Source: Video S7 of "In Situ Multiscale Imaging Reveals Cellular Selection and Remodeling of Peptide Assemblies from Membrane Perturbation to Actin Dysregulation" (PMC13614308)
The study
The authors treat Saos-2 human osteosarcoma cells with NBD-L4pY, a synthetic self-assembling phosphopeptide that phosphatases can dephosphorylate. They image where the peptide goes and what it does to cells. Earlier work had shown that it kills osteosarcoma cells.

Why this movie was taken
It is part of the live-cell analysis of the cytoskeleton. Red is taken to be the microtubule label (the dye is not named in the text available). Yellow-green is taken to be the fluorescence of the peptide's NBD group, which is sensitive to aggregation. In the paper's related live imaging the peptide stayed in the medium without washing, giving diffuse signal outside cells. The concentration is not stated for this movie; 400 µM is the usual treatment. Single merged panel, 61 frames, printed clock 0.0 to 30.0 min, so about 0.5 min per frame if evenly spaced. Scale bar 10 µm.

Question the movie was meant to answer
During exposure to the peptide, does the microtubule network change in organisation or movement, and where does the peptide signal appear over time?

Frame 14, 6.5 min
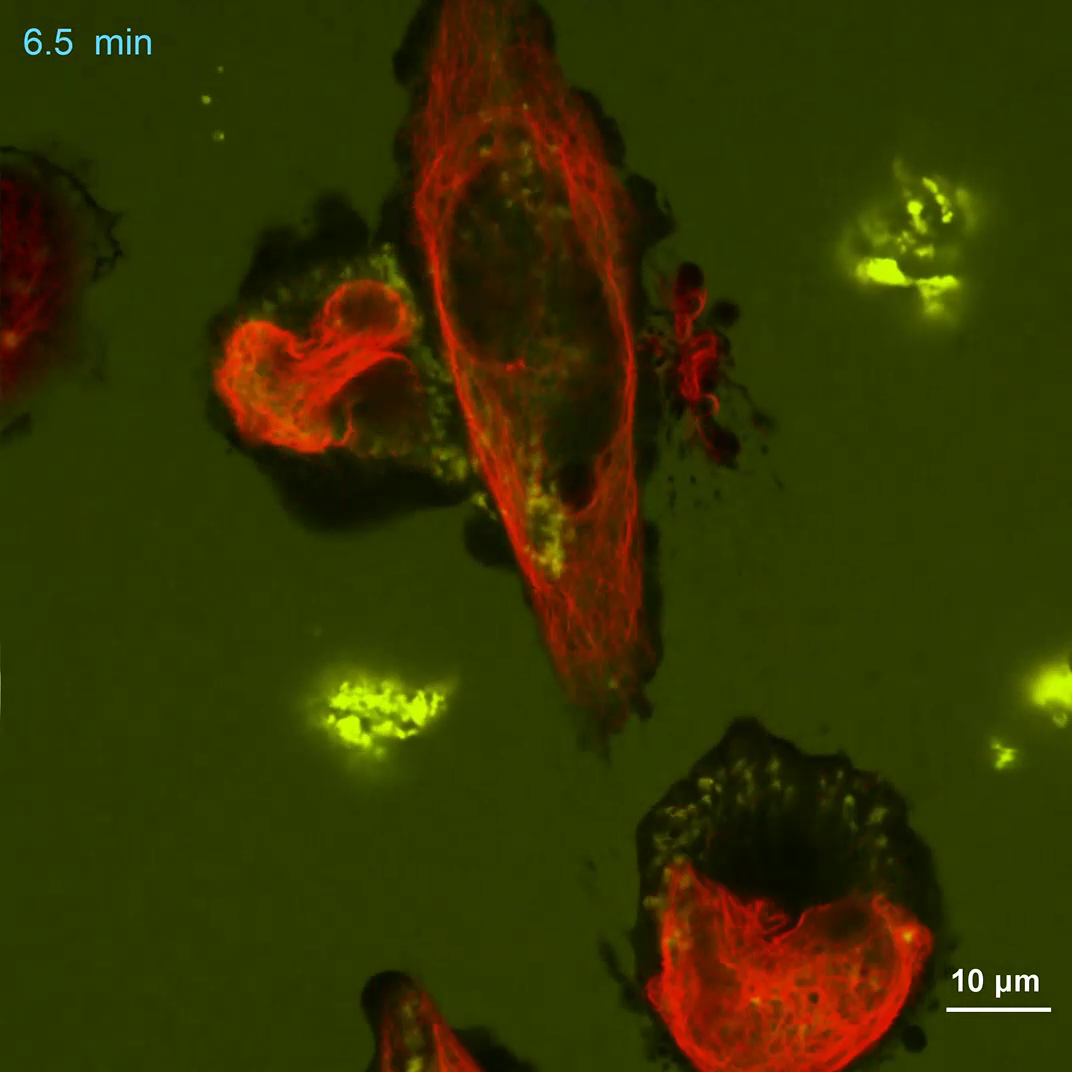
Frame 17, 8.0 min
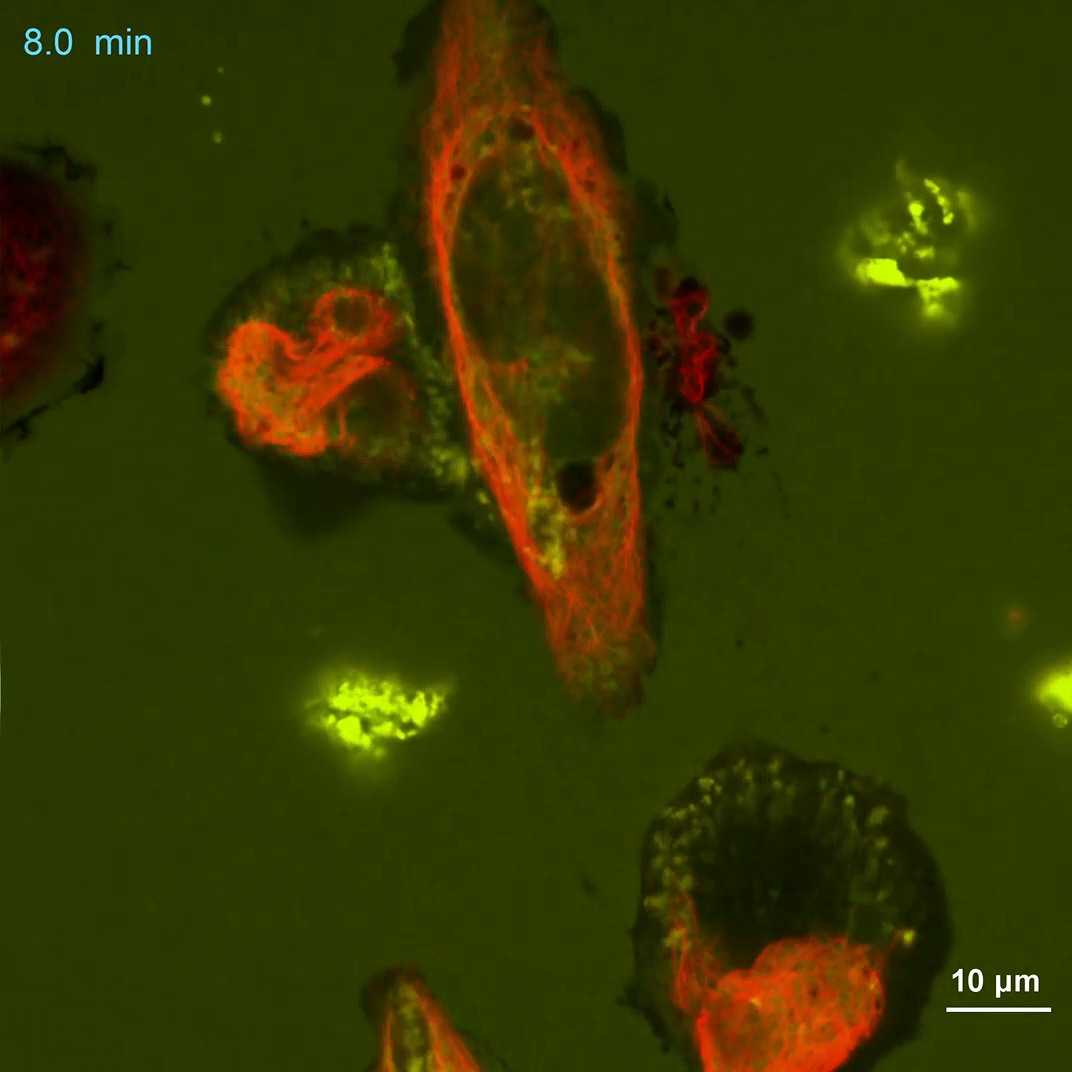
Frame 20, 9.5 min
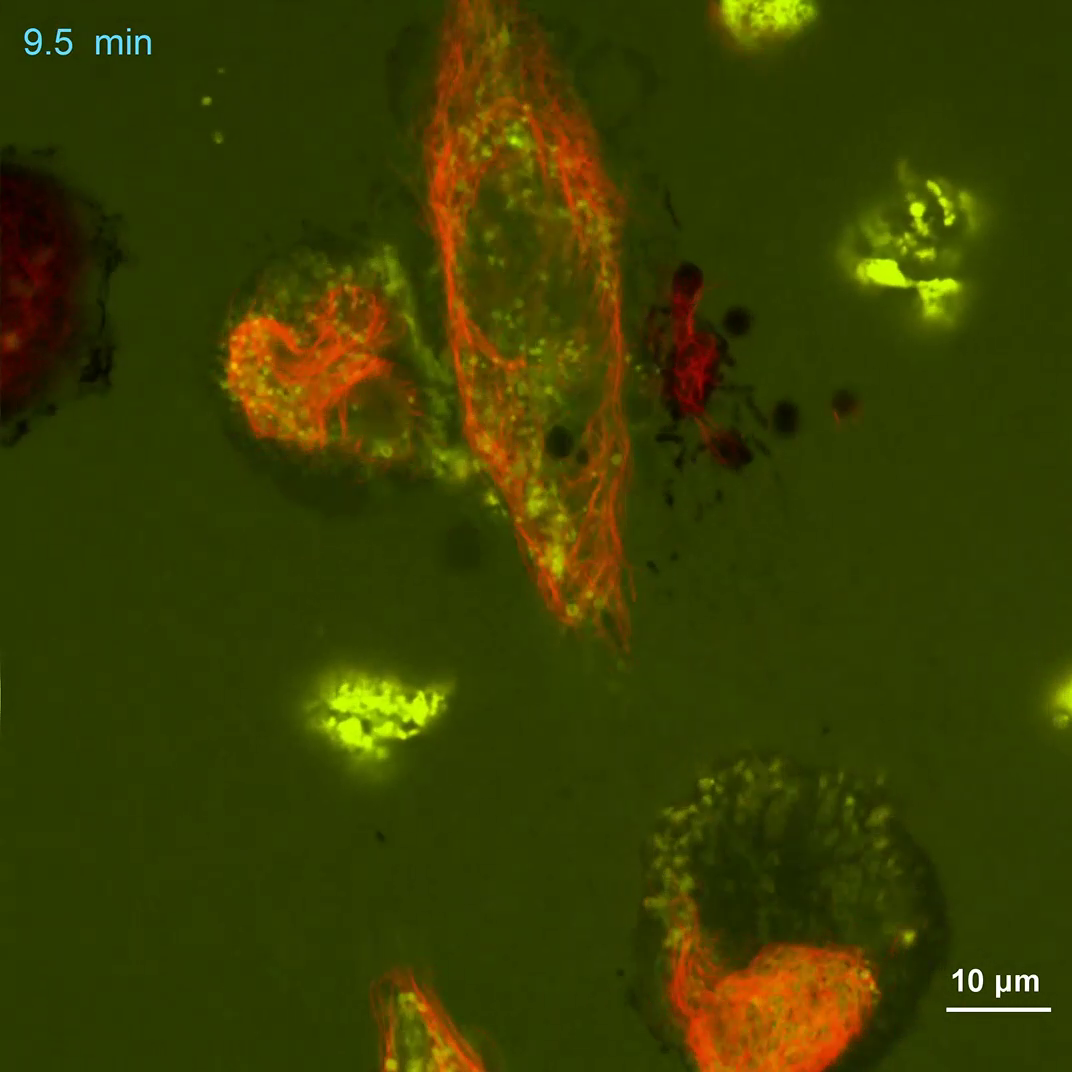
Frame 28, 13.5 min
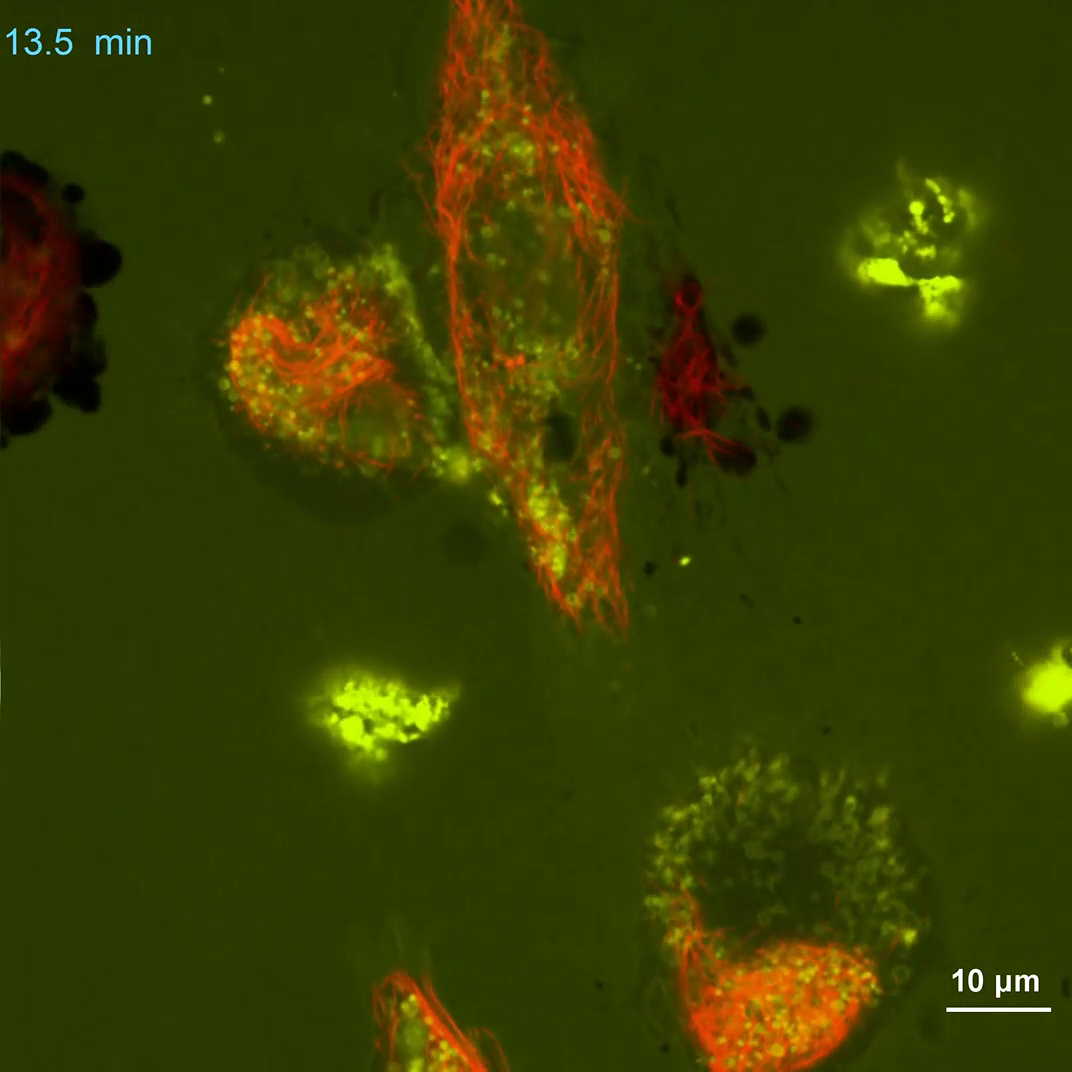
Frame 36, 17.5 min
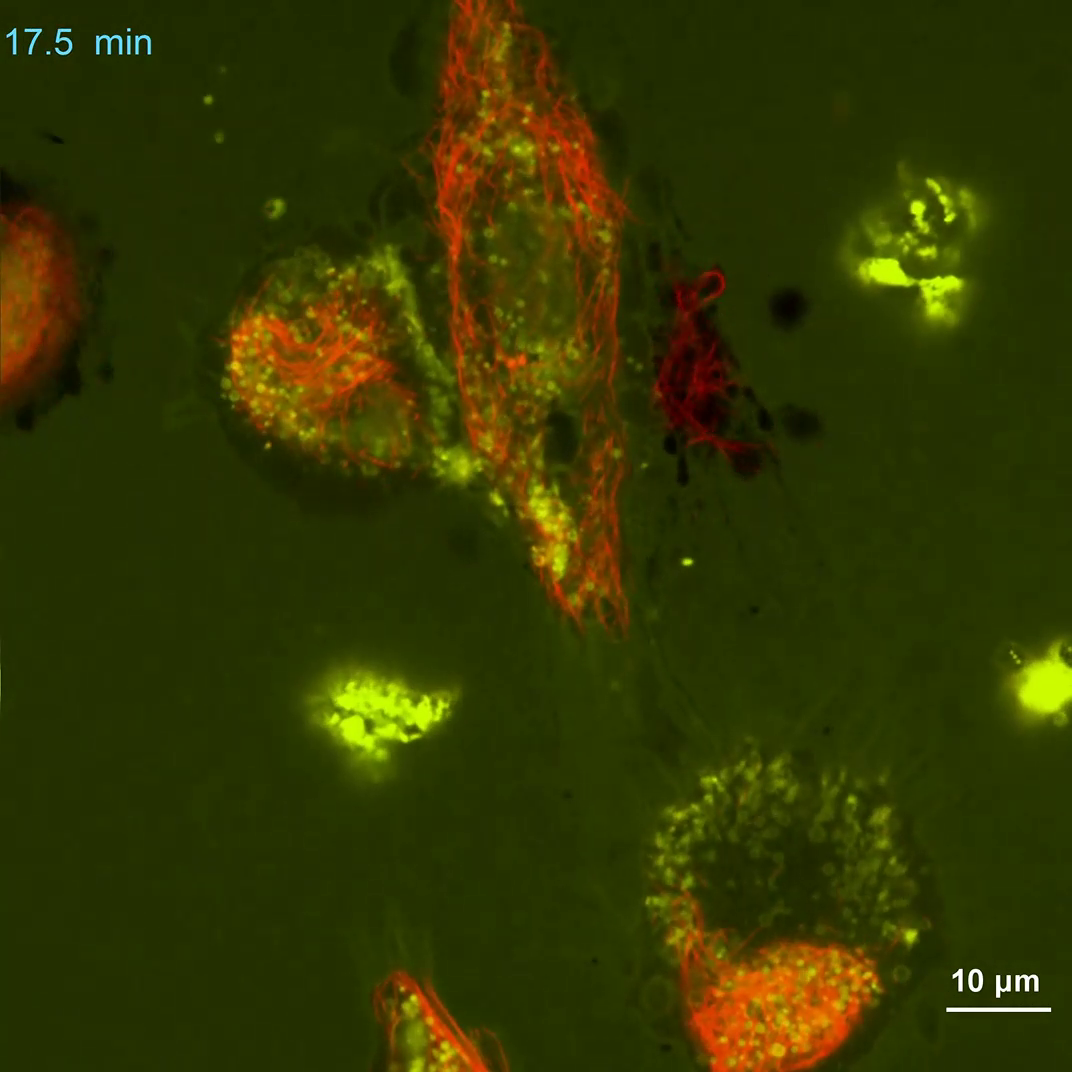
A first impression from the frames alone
A whole microtubule array pulls away from the organelles it normally carries and holds. Seen: the array flattens, crumples and withdraws about 15 µm by 6.5 min and about 20 µm by 7.5 min, roughly 10 µm of it within one 0.5 min interval. The cell outline retreats far less, and the NBD-labelled spots stay near their earlier places. Established: microtubules are normally tied to organelles, nucleus and cortex, so bulk contraction should drag them along. Inference: links between microtubules and organelles or membrane may have failed before or during contraction, or a taut actin-microtubule shell may have been released on one side. Collapse overlaps the first diffuse NBD rise here, so membrane damage and cortical rupture could be one event.

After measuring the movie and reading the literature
Cell skeleton tears free, leaving peptide spots behind
In two of three well-visible bone-cancer cells exposed to a self-assembling peptide, the microtubule network withdrew to part of the cell within minutes while the cell's footprint and its peptide spots stayed put, and in the paper's actin movie the actin skeleton of two other cells did much the same; why it happens was not tested.

What could not be tested comes first: no cell carries actin and tubulin labels together, and there is no live adhesion marker, myosin inhibitor, calcium signal, z-stack or untreated movie. The cause is therefore inferred.

The withdrawal itself is real. It occurs in 2 of 3 well-visible cells of the main movie. In the rounded cell the array's top edge moves 6.5 µm, then 9.5-11 µm, in successive half-minute steps, and 21-23 µm by frame 16; the outline moves 3-4 µm. In the left cell the array loses 55% of its area more gradually while its footprint is unchanged. The spindle cell loses area too, but does not clear one side.

The peptide spots stay within about 0.2 µm over the jump. They were just as still beforehand, and equally still in the spindle cell until frame 16. So they behave like something fixed to the substrate or ventral membrane, not like cargo left by microtubules. Under the moving mass only 8 of 14 could be followed well, so the lower cell is weaker evidence. Spots on the coverslip outside the cell are not excluded.

The actin movie gives a parallel in 2 of about 6 cells: the ring and stress fibres clear part of the cell and curl, past a ring of still spots. Areas fall by 64% and 44%, then largely recover, so refocusing, relabelling or regrowth also matters. Other cells there do not clearly do it.

The best account, at about 60%, is release of a tensed actin-microtubule composite from part of its adhesions. The paper's loss of vinculin patches between 5 and 15 minutes fits. Focal lift and local filament loss remain live rivals. Peptide entry alone is not enough: the left cell contracts before filling, and the spindle cell fills without withdrawing.

The paper reports collapsed, fragmented, immobile microtubules. Its Figure S7 shows this very left cell to 6 minutes, but only in the peptide channel, with blebs marked, so the withdrawal cannot be seen there. Figure S13's profilin-free zones look similar to vacated areas, but this is only a resemblance. Main-text figures could not be viewed.

The nearest paper opened, on a related peptide in the same cell line, already reports contraction and microtubule collapse with membrane fragments left behind. What remains new is the measured withdrawal past fixed spots inside a kept footprint, and its actin parallel. This is a new case of a known kind. Tubulin, actin and vinculin in 3D, with and without blebbistatin, would decide it.

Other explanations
1. Microtubule-organelle links failed: about 10%. For: faint rings and tubule-like bodies later in the vacated zone. Against: the spots never moved with microtubules from about frame 8; after collapse the mass holds bright vesicles and the highest diffuse NBD (0.66 of medium against 0.29 in the centre, frame 14). Untested: no ER or mitochondrial label with tubulin, and vesicles were not tracked travelling with the mass.

2. Array lifted out of the focal plane: about 15% alone, and a likely component. For: single plane; S6 label returns; a related peptide made cells taller. Against: edge crumples sideways and S6 fibres curl in plane.

3. Local depolymerisation or label loss: about 10%. For: spindle array loses area without clearing; the paper says fragmented. Against, in the rounded cell: a coherent edge advances and the mass brightens (ROI about 90 -> 130).

4. Permeabilisation and collapse are one event: about 5%. For: centre NBD rises with the jump (0.15 -> 0.29 of medium, frames 12-14). Against: left cell had lost 31% of array area by frame 9 with NBD 0.32; spindle fills to about 1.4 by frame 21 without withdrawing.

Cross-cutting: spots could lie on the coverslip outside the cell. Not excluded; it would also remove the organelle argument.

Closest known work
Nearest: PMC13067268 (opened passages), a related phosphatase-responsive peptide on the same cell line. Same: live tubulin and actin, contraction and microtubule collapse within minutes, residual membrane fragments marking the old boundary. Differs: described as disassembly with loss of tubulin signal and whole-cell contraction with lost adhesion. Its video was not opened and might show the same thing. What is left as new: measured withdrawal within a kept footprint past fixed peptide spots, and the actin parallel.

PMC6669444 (opened passages): perfringolysin makes cells contract and cortical actomyosin disassemble; sublytic and recovering; no microtubule withdrawal in the passages read.

Not opened (abstracts only): PMC7759381, microtubules, organelles and actin co-move in frog extract; PMC3210454, pneumolysin retraction; PMC8262949, cytoskeleton remodelling before membrane rupture.

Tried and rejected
Drift, saturation, focus jump: do not explain it. S5 lysosome against NBD step lengths: large-step matching unreliable, not used. S6 edge detection failed in rows near neighbours; box areas and images used instead, and boxes for crowded cells pool neighbours. Total red before/after: not usable, array leaves the frame. Spots as microtubule cargo: not supported. Identity of the dark centre (nucleus or thin cytoplasm): undecided. A general statement that peptide-treated cells do this: dropped, since the spindle cell and most S6 cells do not clearly do so.

